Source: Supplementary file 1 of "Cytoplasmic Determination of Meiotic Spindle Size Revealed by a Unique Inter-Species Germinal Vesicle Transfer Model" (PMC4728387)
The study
The authors exchange the germinal vesicle (GV, the large nucleus of the immature oocyte) between mouse and pig oocytes, and ask whether nucleus or cytoplasm sets meiotic spindle size and the timing of maturation.

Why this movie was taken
It illustrates a method, the preparation of the zona pellucida of mouse oocytes before GV removal. GV-stage oocytes from 6–8-week-old ICR females, pre-cultured 2 h with milrinone, which keeps them at the GV stage and lets a perivitelline space develop, are handled in M2 medium with milrinone, cytochalasin B and demecolcine. The tools are a holding pipette and a sharp glass needle. Single light-microscope view; no fluorescent marker is described, so colours report no label. The white cross is not explained. The file has no printed label; species and step come from the Methods text citing it. No clock, frame interval or scale bar is given; mouse oocytes are about 70–80 µm across.

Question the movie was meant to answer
How is the needle used on the zona pellucida of a held oocyte, and what happens to the zona and the oocyte during the manipulation?

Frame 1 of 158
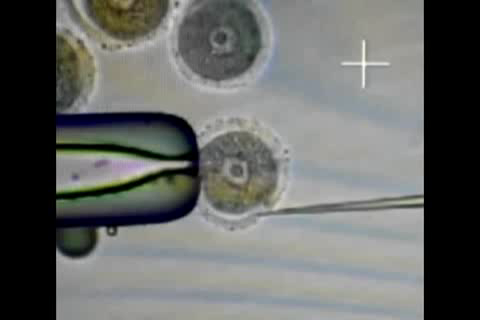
The held cell is a mouse oocyte arrested in prophase of the first meiosis. Its germinal vesicle is intact, a clear nucleus near the cell centre with one dense nucleolus, and a neighbouring oocyte shows the same. From other work, milrinone maintains this arrest by blocking the phosphodiesterase PDE3A, so cAMP stays high and CDK1 stays inactive. Around the cell lies the zona pellucida, an elastic extracellular coat of cross-linked ZP glycoprotein filaments that protects the oocyte and later binds sperm. It is also the barrier to reaching the nucleus.

The perivitelline space separates zona from plasma membrane and gives a needle room to pass without entering the cell. Cytochalasin B disassembles cortical actin, making the surface more deformable, and demecolcine depolymerises microtubules; both should help the oocyte survive handling. The manipulation tests whether the zona can be breached while the cell stays whole.

At present suction holds the oocyte by its zona against the pipette. The needle tip has reached the zona on the far lower flank, ending close to the narrow perivitelline gap, off to the side of the nucleus. The oocyte remains rounded with a smooth outline, apart from a slight irregularity near the tip. Whether the needle has already pierced the zona or only lies against it cannot be told from this single focal plane.

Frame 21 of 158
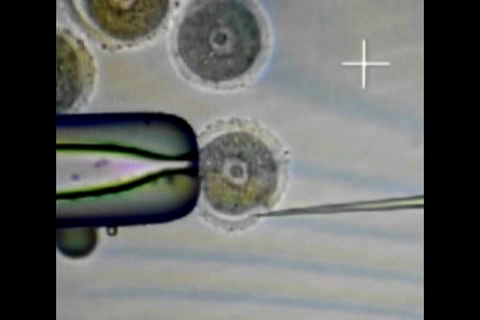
The oocyte and its zona are essentially unchanged: the needle rests at the same site on the zona's lower flank, with any tip movement too small to call an advance. The zona keeps its curvature, neither dented inward nor drawn out, so the needle is probably putting little net force on it. An elastic coat pushed by a blunt or stalled tip would be expected to dimple before giving way. The absence of a dimple fits either light contact beside the zona or a tip already through it, and this view still does not separate the two.

The cell inside is equally steady. The germinal vesicle and its nucleolus hold their place, the perivitelline gap stays open, and the small irregularity of the cell edge near the tip neither grows nor leaks cytoplasm, so there is no sign that the plasma membrane has been breached.

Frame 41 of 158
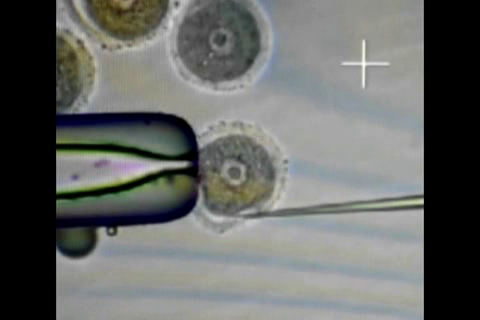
The zona pellucida is now under load, and the needle has probably pierced it and is sliding through the perivitelline space. The tip first backed out by roughly 17 µm (taking the cell as about 75 µm across) to the outer margin of the coat, perhaps leaving it altogether. The oocyte shifted about 5 µm away from the needle side as this happened, and came back as the tip returned, so glass and coat were already mechanically coupled. The site shows no visible hole or torn edge in that moment, as expected if a fine puncture closes elastically or if the coat had only been touched. The needle then advanced past its earlier position, along the lower flank at a tangent to the cell. The zona beyond the tip has lost its smooth curve and is drawn out into a blunt corner, as expected of an elastic glycoprotein coat stretched from within. A tip pushing only from outside would more likely dent it inward, though one focal plane cannot exclude a needle passing above or below.

The oocyte flattens along the shaft instead of being impaled, which fits a soft, cytochalasin-treated cortex yielding to the glass. The germinal vesicle and nucleolus remain intact and well away from the needle, and no cytoplasm escapes, so the plasma membrane appears unbroken. No slit in the zona is visible yet.

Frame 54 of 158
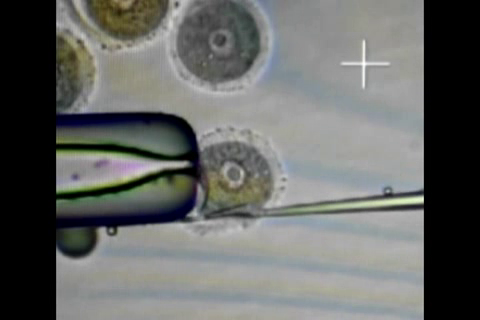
The needle has now skewered a shallow segment of the zona pellucida. Its tip slides on along the flank in uneven steps and now seems to emerge beside the holding pipette, leaving a thin crescent of coat on the side away from the cell. This strengthens the reading that the shaft runs through the perivitelline space, with an entry and probably an exit hole, though the exit lies against the pipette edge and is hard to see.

The zona shifts as a connected elastic sheet: debris on its free side moves around toward the needle, and the coat opposite settles closer, as if dragged toward the shaft. Rolling of the whole oocyte could contribute.

The cell flattens further where it meets the glass and looks shorter across that axis, probably bulging out of the focal plane since no cytoplasm escapes. A gap has opened between it and the pipette. The germinal vesicle stays round and intact. The zona bridge over the needle is still uncut.

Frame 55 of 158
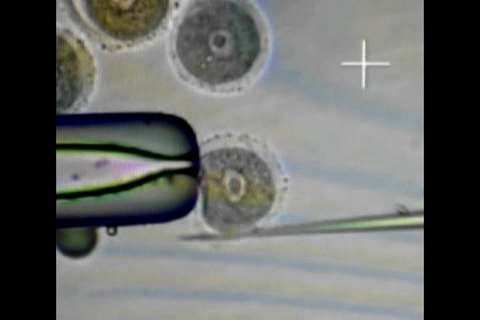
The oocyte has rebounded into the space the needle was pressing on, and its zona now appears to be pulled outward. The shaft has swung away from the cell's centre and below the pipette's corner; how fast is unknown, because the file samples this motion coarsely. The flattened cell edge follows it and rounds out toward the glass, as expected when a soft, cytochalasin-treated cell loses its compression. The bright zona margin beside the pipette now tapers toward the shaft, so the coat is probably being drawn taut over it.

The crescent of zona beyond the needle is no longer visible. It may be stretched thin against the glass, rolled out of focus or torn; no free edges or open slit show, so a cut cannot be claimed.

The germinal vesicle shifts about 13 µm the same way as the cytoplasm and looks oval along the pull, its long axis about a quarter longer than its short one against roughly a tenth before. It may be deforming with the cell, but this image is blurred by motion, which would elongate it too. No cytoplasm is seen escaping, although the needle-side membrane is blurred.

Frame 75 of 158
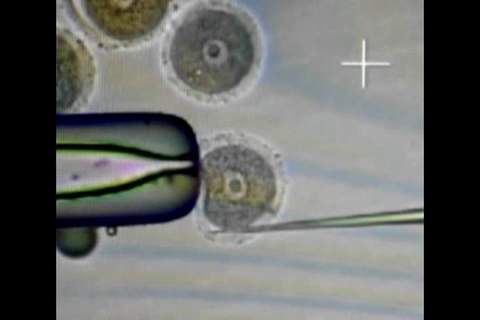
The zona has recoiled into a nearly round coat. The needle first dragged the oocyte and zona slightly with it, then drew back until its tip lay under the cell. As the pull eased, the tapered margin relaxed, as expected of an elastic glycoprotein network. The needle has since advanced again along the same flank. A crescent of zona is once more visible beyond the shaft, so the crescent lost earlier was probably stretched or out of focus rather than torn away.

This second pass probably runs back through the perivitelline space, via the first puncture or a slit made while the zona was strained beside the pipette. No free edges show, so a cut remains unproven.

The cell surface yields again where the shaft meets it. A small projection reaches toward the zona on the side away from the pipette, perhaps cortex adhering to the coat; it does not spread into a leak. The germinal vesicle is at most slightly oval as soon as the image is sharp again, with its long axis about 15% longer, easing to the 10% it had at the start. Most of its earlier elongation was therefore probably motion blur, and the nucleus itself was little strained.

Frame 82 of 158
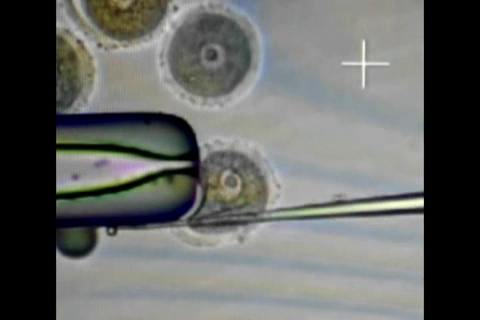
The needle now skewers the zona completely, with its tip emerging well beyond the coat alongside the holding pipette. This strengthens the case for both an entry and an exit hole. The shaft has thrust on under the cell by well over half a cell diameter, bringing a thicker part of the glass against it, and nothing shows that it has stopped. The zona yields elastically: its margin beside the pipette is drawn into a taut curve toward the exit, while a crescent of coat still bulges beyond the shaft. That segment is now trapped on the glass, probably ready to be rubbed or torn against the pipette, but it is not visibly cut.

The oocyte is pushed toward the pipette and looks narrower, and its small projection is no longer seen. Cytoplasm shows on both sides of the shaft, with dark streaks that may be a folded cell surface. The needle probably crosses above or below the cell and indents it, although penetration cannot be excluded in one plane. The germinal vesicle stays intact and clear of the glass, and no cytoplasm leaks.

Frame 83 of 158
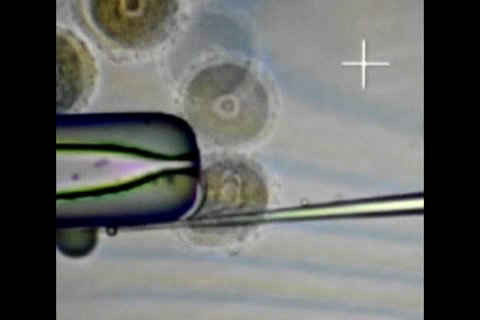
The needle has slid on through the skewered zona by about 35 µm along its own axis without dragging the oocyte with it. While suction holds the coat against the pipette, the glass can evidently run through the holes in it. The shaft keeps its line, so this is a deeper thrust rather than a sideways press.

A free neighbouring oocyte has meanwhile come about 50 µm closer, until its zona meets the zona of the held oocyte. The other free oocytes move far less and the holding pipette stays still, so a uniform shift of the dish does not explain this. A local current could have carried it, from the needle or from a change in pipette pressure, and the video may also skip time here.

The held oocyte sits about 12 µm further from its neighbour, with more cytoplasm beyond the needle. It is probably nudged by contact or by the same flow, and its skewered zona lets it slip or roll along the glass. The cell stays compact despite this, and no cytoplasm is seen escaping.

Its germinal vesicle looks doubled and the neighbour looks divided by a dark boundary, but both carry remnants of the previous image, so neither shows nuclear or cytoplasmic damage. The zona crescent still bulges beyond the shaft, with no visible cut.

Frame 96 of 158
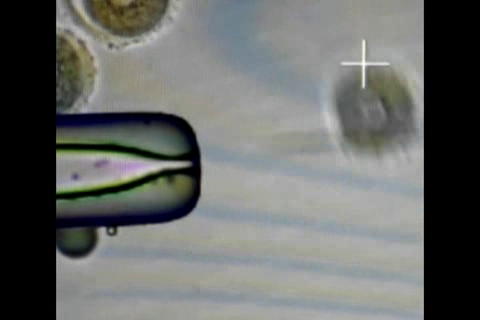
The oocyte has been released from the holding pipette, and its zona seems to carry it on the needle. Just before release, the germinal vesicle and the neighbour's cytoplasm appeared single and whole, confirming that the doubling was a blending effect. The dark streaks in the cytoplasm had also faded as the shaft drew back a little and slid toward the cell's margin, which fits reversible surface folding better than a wound.

The oocyte then left the pipette with the glass still across it and the tip showing beyond the coat, and it travelled as the needle withdrew. With no suction opposing the pull, this strongly supports a skewered zona, although adhesion could contribute. The neighbour was swept away around the time of release, probably by outflow from the pipette.

Finally a blurred oocyte moves through the open medium, on the opposite side of the pipette's axis from where it was skewered. The needle has not vanished: a faint, defocused shadow of the shaft still runs up to the cell. It is therefore probably the released oocyte, lifted out of focus and swung across on the needle. Its edge is too smeared to reveal a slit, so a zona cut remains unproven.

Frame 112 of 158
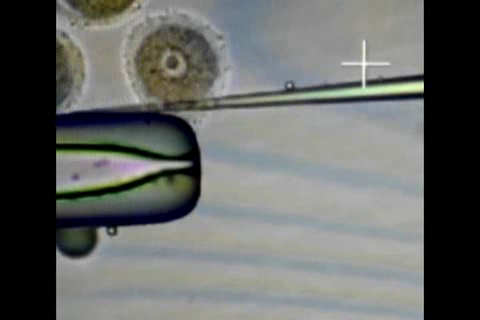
The oocyte comes back into view carried on the needle without suction, and its zona is now being worked against the outer side wall of the holding pipette. A faint rim of coat lies on the far side of the shaft as the cell arrives, which further strengthens the case for a skewered zona.

The shaft runs deep along the pipette shoulder, probably trapping the zona segment between two glass surfaces. The needle then draws partly back, and the oocyte slides with it along the wall. This would rub the trapped glycoprotein sheet until it wears through, while the cell stays on the free side. During the slide the oocyte shows a dark rim and bright nucleolus, then returns to normal contrast. It probably rose or fell out of focus, since the pipette's appearance is unchanged.

At the end a faint, debris-dotted crescent of zona still lies beyond the shaft, so the cut looks incomplete. The germinal vesicle remains round and central, the perivitelline space stays open and no cytoplasm escapes.

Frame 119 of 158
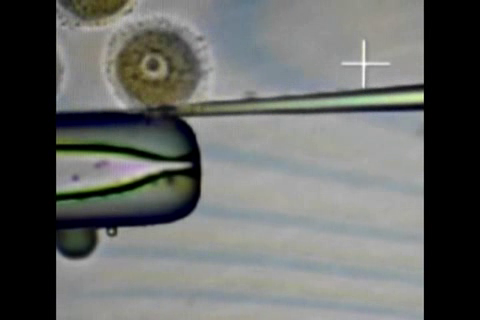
The zona pellucida segment caught beyond the needle is now being pinched against the holding pipette's side wall and rubbed. The needle pressed toward the wall, then slid forward by nearly 40 µm, and the oocyte moved toward the pipette's rear only about half as far. The shared movement suggests the zona is still hooked on the glass, and the shortfall means the shaft also slid through or over the coat, which is what would shear it. Friction could also carry the cell. A nearby free oocyte shifted the same way without contact, so dragged fluid probably contributes.

The debris-dotted crescent beyond the shaft disappears as the needle closes on the wall, leaving a dark, ragged smear at the contact. This is probably zona and its debris squeezed between two glass surfaces, where shear could wear through the glycoprotein network. The loss of the crescent could mean compression or a partial cut, and no free zona edges are visible.

The oocyte stays round on the free side, its cortex reaching close to the shaft. The germinal vesicle and nucleolus remain intact and no cytoplasm escapes, so the load falls mainly on the coat.

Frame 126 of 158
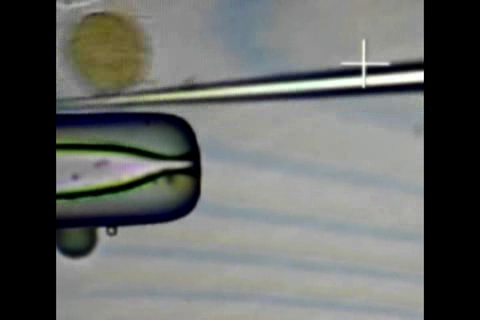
The pinched zona has been through a long rubbing stroke, and the load has now been taken off it. The needle drove about 110 µm along the pipette wall toward the rear, carrying the oocyte partly out of view. It slid some 25 µm further than the cell did, so the coat was probably sheared between glass surfaces as well as dragged. The dark, ragged contact material travelled with the oocyte and left no obvious residue on the wall, which fits zona and trapped debris better than dirt stuck to the pipette.

The shaft then lifted clear of the wall and drew back, and the oocyte returned with it without suction, nearly as far as the glass. This suggests the zona is still hooked, although drag or adhesion could do the same. No zona crescent shows in the opened gap, which could mean a cut, but the tip is out of view.

Before the lift, the germinal vesicle and nucleolus looked intact. The now featureless cell is blurred by motion or defocus, which says nothing about nuclear loss. No cytoplasm is seen escaping.

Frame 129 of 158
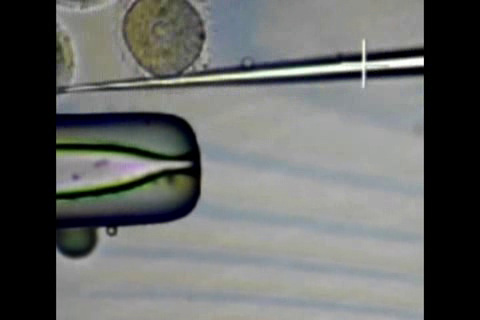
The oocyte has survived the rubbing stroke as a whole cell. It has moved forward along the pipette wall with the withdrawing needle and come back into sharp view; when within the interval it moved cannot be said, because the video repeats the previous image until the new one appears. Its cytoplasm is granular and evenly filled, and its germinal vesicle and nucleolus are distinct and central, so the earlier featureless look was blur rather than nuclear damage. No cytoplasm is escaping.

The zona is still around the free side, marked by its rim of attached debris. Where the cell meets the shaft, no crescent of coat shows beyond the glass, although the gap to the pipette is now wide and clear. With the tapering tip almost fully in view, this favours a cut or nearly worn-through segment more than before. However, the oocyte travelled almost as far as the shaft, about 55 µm against 60 µm, so a remaining zona bridge, adhesion or fluid drag may still couple them. The slit itself is not resolved. Other oocytes appear nearby, so local flow may also have contributed.

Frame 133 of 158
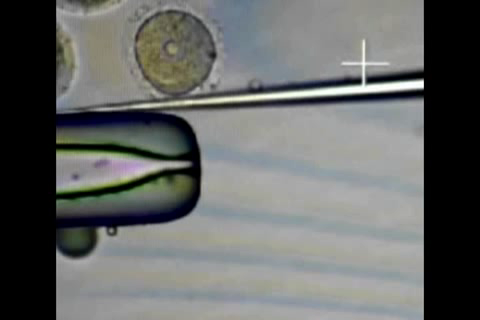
The zona pellucida is probably still tethered to the needle, which has returned to the holding pipette's side wall, perhaps for another rubbing stroke. The shaft has swung to the wall, away from the cell, and the oocyte has followed about two-thirds as far. The glass could not have pushed the cell that way, so something pulled it. A remaining zona bridge fits best, which weakens my previous lean toward a cut, although adhesion or fluid drag could contribute, and the incomplete following leaves room for them. The oocyte to its side barely moves, arguing against a strong general current.

The cell edge, previously pressed against the shaft, now looks rounder, with a narrow clear gap beside the glass. This fits a soft cortex springing back as its load eases, though slight rolling could look similar. The zona's debris-marked rim, germinal vesicle and nucleolus are clear, and no cytoplasm escapes. A dark spot sits at the cell margin on the side toward the needle's base, as it did before the swing. It may be a local fold or attached debris. Neither a slit nor a trapped zona crescent is visible at the wall.

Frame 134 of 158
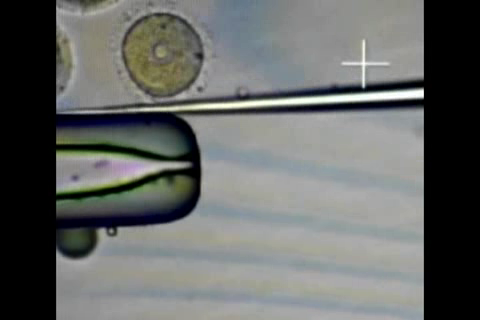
A second rubbing stroke on the zona pellucida has begun. The needle pivots harder against the holding pipette's shoulder and slides toward its rear, and the oocyte travels almost exactly as far as the shaft along the wall. A speck near the cell margin and the debris on the zona keep nearly the same orientation, so the cell is carried without obvious rolling, as a loose sphere driven only by friction might roll. The oocyte beside it shifts only a fraction as far, so flow contributes little. Together these favour a remaining zona bridge on the glass, though adhesion is still possible.

Any trapped segment is presumably being sheared between needle and wall, but neither it nor a slit is visible. The oocyte stays round and clear of the pinch, separated from the shaft by a thin gap. The germinal vesicle and nucleolus remain sharp and central, and no cytoplasm escapes.

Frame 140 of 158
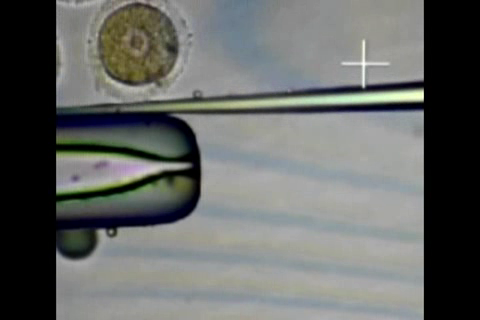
The zona pellucida appears to be losing its hold on the needle, probably because the rubbed segment has worn through, although the coat could instead be sliding along the shaft. The needle advances along the pipette wall by about 45 µm in all. Over the first half the oocyte follows about three-quarters as far, but over the second half only about a third, and it also moves away from the shaft. This weakens the case for a tight zona bridge. Neighbouring oocytes shift the same way, so dragged fluid or contact now explains more of the motion.

The coat is visible on the needle side as a pale, somewhat ragged rim outside a wide perivitelline gap. That could be a relaxed or cut zona, but no slit or free edges are resolved.

The nucleolus turns from bright to dark while the pipette looks unchanged, so the oocyte probably changed height rather than altering its nucleus. The germinal vesicle stays central and the cell round, with no cytoplasm escaping.

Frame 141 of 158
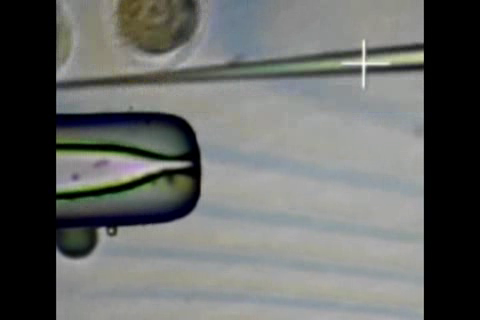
The oocyte is being moved off the pipette wall with its zona pellucida, and the coat now seems only loosely coupled to the needle. The shaft lifts away from the wall and draws back. The oocyte moves sideways about as far as the glass, but less than half as far along its axis. The sideways movement needs no tether, since the shaft now pushes from the wall side. The partial axial following fits a zona slipping along the glass, or drag in the fluid. A neighbour also shifts forward, which favours some drag.

The gap opened between shaft and wall is clear, with no zona crescent or strand bridging it. A speck a few micrometres across stays behind beside the wall where the coat was rubbed. It could be a shed scrap of zona or only debris. The empty gap modestly supports a worn-through segment, but the tip is out of view and no slit or free zona edges are resolved.

The zona's pale rim still surrounds the cell on the needle side. Shaft and oocyte are softer, from motion or a rise out of focus, so the fainter germinal vesicle does not indicate damage. No cytoplasm is seen escaping.

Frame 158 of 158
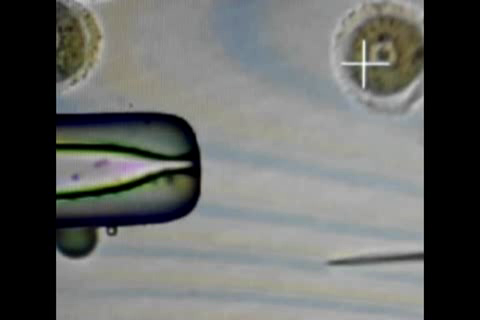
The zona pellucida has let go of the needle, and the oocyte is free inside its coat. The shaft first withdraws with the oocyte following, until its tip lies just beside the zona. The needle then swings well clear while the oocyte drifts separately with no visible strand between them, as expected if the rubbed segment wore through or the coat slid off the tip. The neighbouring oocyte hardly moves during this drift, so local flow in the needle's wake is likelier than a whole-dish shift.

What is probably the same cell, although it changes height and sharpness on release, now shows a wavy, uneven zona along one side, with a wide perivitelline space beneath. This fits a slit coat with lifted edges and is the best support yet for a cut, but no opening is resolved and debris or tilt could mimic it. The oocyte stays compact, its germinal vesicle and nucleolus are distinct, and no cytoplasm escapes, so the damage seems confined to the coat. Such a slit would give access for removing the nucleus later.

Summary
The zona pellucida, an elastic glycoprotein coat, takes most of the load while the soft oocyte inside yields. No frame interval is given and many frames repeat or blend others, so times are frame numbers and neither speeds nor pauses can be read. At frame 1 a germinal-vesicle oocyte is held by suction, with the needle at its zona near the perivitelline gap. The tip backs out to the coat's outer margin by frame 30, then by frames 41–54 has probably entered the gap, stretching the coat and flattening the cell. At frame 55 the needle swings outward and the cell rounds back out toward it; by frame 75 the zona has recoiled. A second pass at frames 78–84 appears to skewer the coat through entry and exit holes. At frame 89 the oocyte has left the pipette, and it travels on the needle. In frames 103–134 the trapped zona is probably rubbed between needle and pipette wall in repeated strokes, with the shaft moving up to 25 µm further than the cell. Coupling to the needle loosens in frames 137–141, and by frame 158 the oocyte is free. The germinal vesicle is intact whenever it is in focus, and no cytoplasm is seen escaping.

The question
The movie answers partly. The needle's use is fairly clear: it passes tangentially through the zona beside the cell (frames 38–84), suction is released while the oocyte stays on the needle (89–99), and the skewered segment is worked against the outside of the holding pipette (103–140). The zona stretches, recoils and finally lets go (55, 75, 137–158). The oocyte flattens and recovers without visible lysis. A slit is the likeliest result, supported by the loss of coupling and the uneven coat at frame 158. The paper's second supplementary movie also fits: there a wide, blunt pipette works inside the coat of a different held oocyte and draws material out, which suggests an opening made beforehand. However, no opening or free edges are resolved here, so the coat could instead have slipped off. One focal plane also cannot exclude a small membrane wound.

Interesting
First, the germinal vesicle keeps its shape and place while the cell around it is flattened. Its long axis is about 10% longer than its short one before the swing, 25% longer only in the motion-blurred images at frames 55–57, and back to about 10% by frame 66. The nucleus may be stiffer than the drug-softened cytoplasm that carries it. Confidence is low to moderate, because the germinal vesicle spans only about 20 pixels. High-speed imaging of a labelled nuclear envelope, with and without cytochalasin B, would test this.

Second, a dark spot stays at the same place on the cell margin from frame 129 to 140, through a change of focus, and dark patches appear near the nucleus and margin at frame 158. They could be local cortical folds or sealed wounds, but attached debris is equally plausible, and they may not be the same feature. Confidence is low. A focal series with a membrane-impermeant dye would separate these.

Third, the perivitelline space looks wide beneath an uneven zona at frame 158. Cutting may release tension stored in the coat. Confidence is low to moderate, since tilt could mimic it. Labelled zona imaged in three dimensions before and after cutting, against uncut controls, would show any opening and recoil.

